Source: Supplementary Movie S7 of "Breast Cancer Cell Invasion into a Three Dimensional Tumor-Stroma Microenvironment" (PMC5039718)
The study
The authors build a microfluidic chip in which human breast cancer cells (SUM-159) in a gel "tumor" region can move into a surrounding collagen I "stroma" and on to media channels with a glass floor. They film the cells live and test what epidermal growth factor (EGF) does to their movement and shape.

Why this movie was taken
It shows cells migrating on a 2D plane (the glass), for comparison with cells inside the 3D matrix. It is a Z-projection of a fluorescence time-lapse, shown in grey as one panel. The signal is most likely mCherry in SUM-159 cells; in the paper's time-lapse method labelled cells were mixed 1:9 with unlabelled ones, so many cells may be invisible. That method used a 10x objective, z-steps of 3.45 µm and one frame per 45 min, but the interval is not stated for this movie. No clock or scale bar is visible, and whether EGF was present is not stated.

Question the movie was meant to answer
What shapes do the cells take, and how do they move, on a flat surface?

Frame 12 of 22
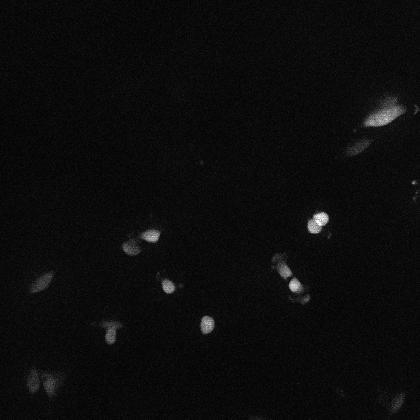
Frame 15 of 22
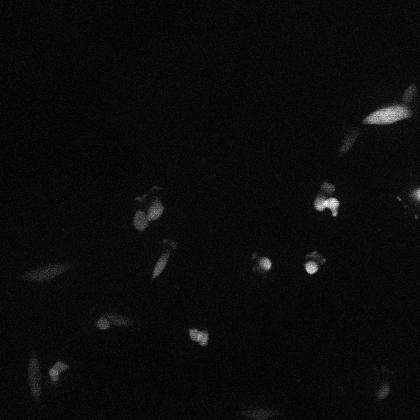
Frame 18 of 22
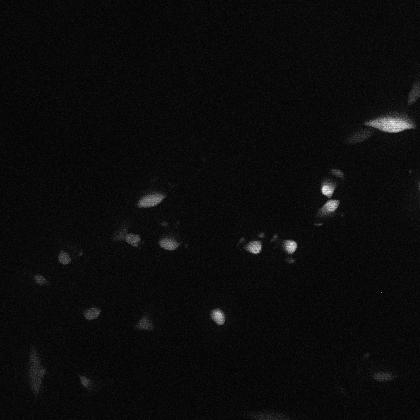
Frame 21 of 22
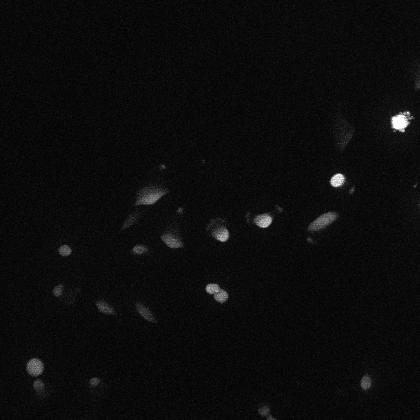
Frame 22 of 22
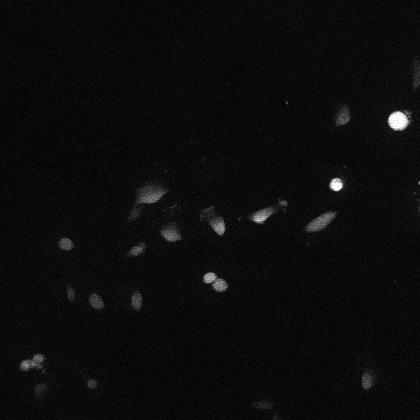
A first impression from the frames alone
A cell becomes lobed as if cleaving, goes back to one body, rounds, and only then splits cleanly. Seen: a smooth oval becomes two bodies with a bulge (14), a tight cluster (15), two lobes on a different axis (16), one lumpy body (17), an oval (18), a lengthened lobed body (19), a smooth round body (20) and then two equal touching bodies (21-22). The lobe axis changes between frames, and the notes report little loss of label up to 18. Established: normal cytokinesis does not reverse, but furrows can regress, and cells with unbalanced cortical tension can oscillate in shape during a long mitosis. Inference: this could be a prolonged mitosis with unstable cortex and late successful cleavage, furrow regression followed by another attempt, or interphase blebbing before an ordinary division. The first two would be unusual. Coarse sampling and overlap keep confidence low.

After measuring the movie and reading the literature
Two touching cells may mimic a reversed division
A single breast cancer cell that seems to start dividing, undo it and divide again is more likely two small touching cells that turn around each other and overlap in a flattened 3D image, although the movie cannot prove this.

This is one event in one movie, and the decisive tests, a z-stack and nuclear counts, cannot be run. The outlines that the first reader described are there: an oval, two lobes at frame 14, a cluster, two lobes on a new axis at 16, a single oval at 18, a round body at 20 and two bodies at 21-22. The claim that one cell reversed its cleavage, rounded and then split is not supported.

A reunited cell should regain its full size and label. This one looks smallest and dimmest when it looks single. In 4 of 4 clear two-lobe frames the fitted volume is about 3000-3150 cubic pixels; in the single views of frames 18 and 20 it is 1810 and 2219. Label jumps 41% between frames 20 and 21, which 0 of 60 steps of isolated compact objects do. Two clear control mothers brighten by about two thirds on rounding; the target hardly changes. A single lobed cell in Movie S2 that retracts into one body keeps its label, unlike the target.

I therefore favour two small touching cells, perhaps sisters from a division at 13 to 14, which turn around each other and overlap in the projection (about 60%). The junction is brightest in 3 of 3 partly merged frames, and one S2 pair divides, overlaps on a new axis and then separates as two cells. Pairs of MDA-MB-231 cells, many of them sisters, are known to rotate (PMC8491951).

Several results go against this reading. The known S2 pair lost only about 8% of its label when it overlapped and did not regain it; a known pair in this movie faded without recovery. Two-body fits gave inconsistent volumes in the merged frames. The 13 to 14 split has a ratio of 1.14, also outside the four controls. One clean division shows a small central bump. So one lobed interphase cell that divides at 20 to 21 remains a serious rival (about 30%). Furrow regression with a second attempt, resembling the failures in PMC5438690, gets about 6%.

The source paper uses this movie only for migration on glass; its text, Figs 6, 7, 9, 10, S5 and S8 and the supplement do not show the event. Seen: outlines, label and size. Untested: number of cells, sisterhood and mechanism. The apparent reversal is most likely a projection effect, and scores low.

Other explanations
1. One interphase cell with lobes, then an ordinary division at 20 to 21: about 30%. For: S2 has a single lobed cell that retracts into one body; the target had a hook at frame 7. Against: that S2 cell conserves label and the target does not; no mitotic brightening; frame-20 body is small (205 px, against 315 and 296 px in the two best control mothers).

2. Furrow regression and a second, successful attempt: about 6%. For: turning axis and return to one outline, as in PMC5438690. Against: a reunited cell should recover its size and label, but the one-body views are smaller and dimmer. An upright elongated cell would also look small, so this is not strictly excluded.

3. Prolonged mitosis with unstable cortex: about 3%. Against: never as bright as the two round control mothers, and the same size test.

4. Imaging fault such as scaling or splicing: about 1%. Frame-wide foreground changes by only about 7% at 20 to 21.

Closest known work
PMC8491951 (opened, passages read): nearest to my reading. MDA-MB-231 pairs, many of them sisters staying together after division, almost invariably rotate around each other. Same: touching breast cancer pair with a turning axis. Differs: other cell line, plain 2D culture, fine time sampling, no overlap in projection. What is left as new: only one possible further example in SUM-159, unproven.

PMC5438690 (opened, passages read): nearest to the first reader's idea. In tumour spheroids the division axis turns and cytokinesis fails, leaving one round cell. Differs: nuclear markers used, ends binucleate, no later clean split in the passages read.

Not opened, title and abstract only: PMC4845473 (overlapping nuclei hinder mitosis analysis), PMC4872764 (elongated mitosis in 3D collagen), PMC4891019 (cytokinesis regression after chrysotile).

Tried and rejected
One-versus-two-ellipse fits by BIC preferred two bodies in 12 of 12 frames, including the single-looking 8, 12 and 13, so they do not discriminate. Two-body volumes in merged frames were unstable and depended on the overlap rule. The projection type could not be fixed from the fits. Label loss in known overlapping pairs was tested as a positive control and did not reproduce the size of the target's change. Two of the four division controls (0.65, 0.70) have a dim or overlapping second body and are weak. Dating the splits by cell-cycle length was rejected because the interval for S7 is not stated. S1, S3 and S6 cannot test the event.

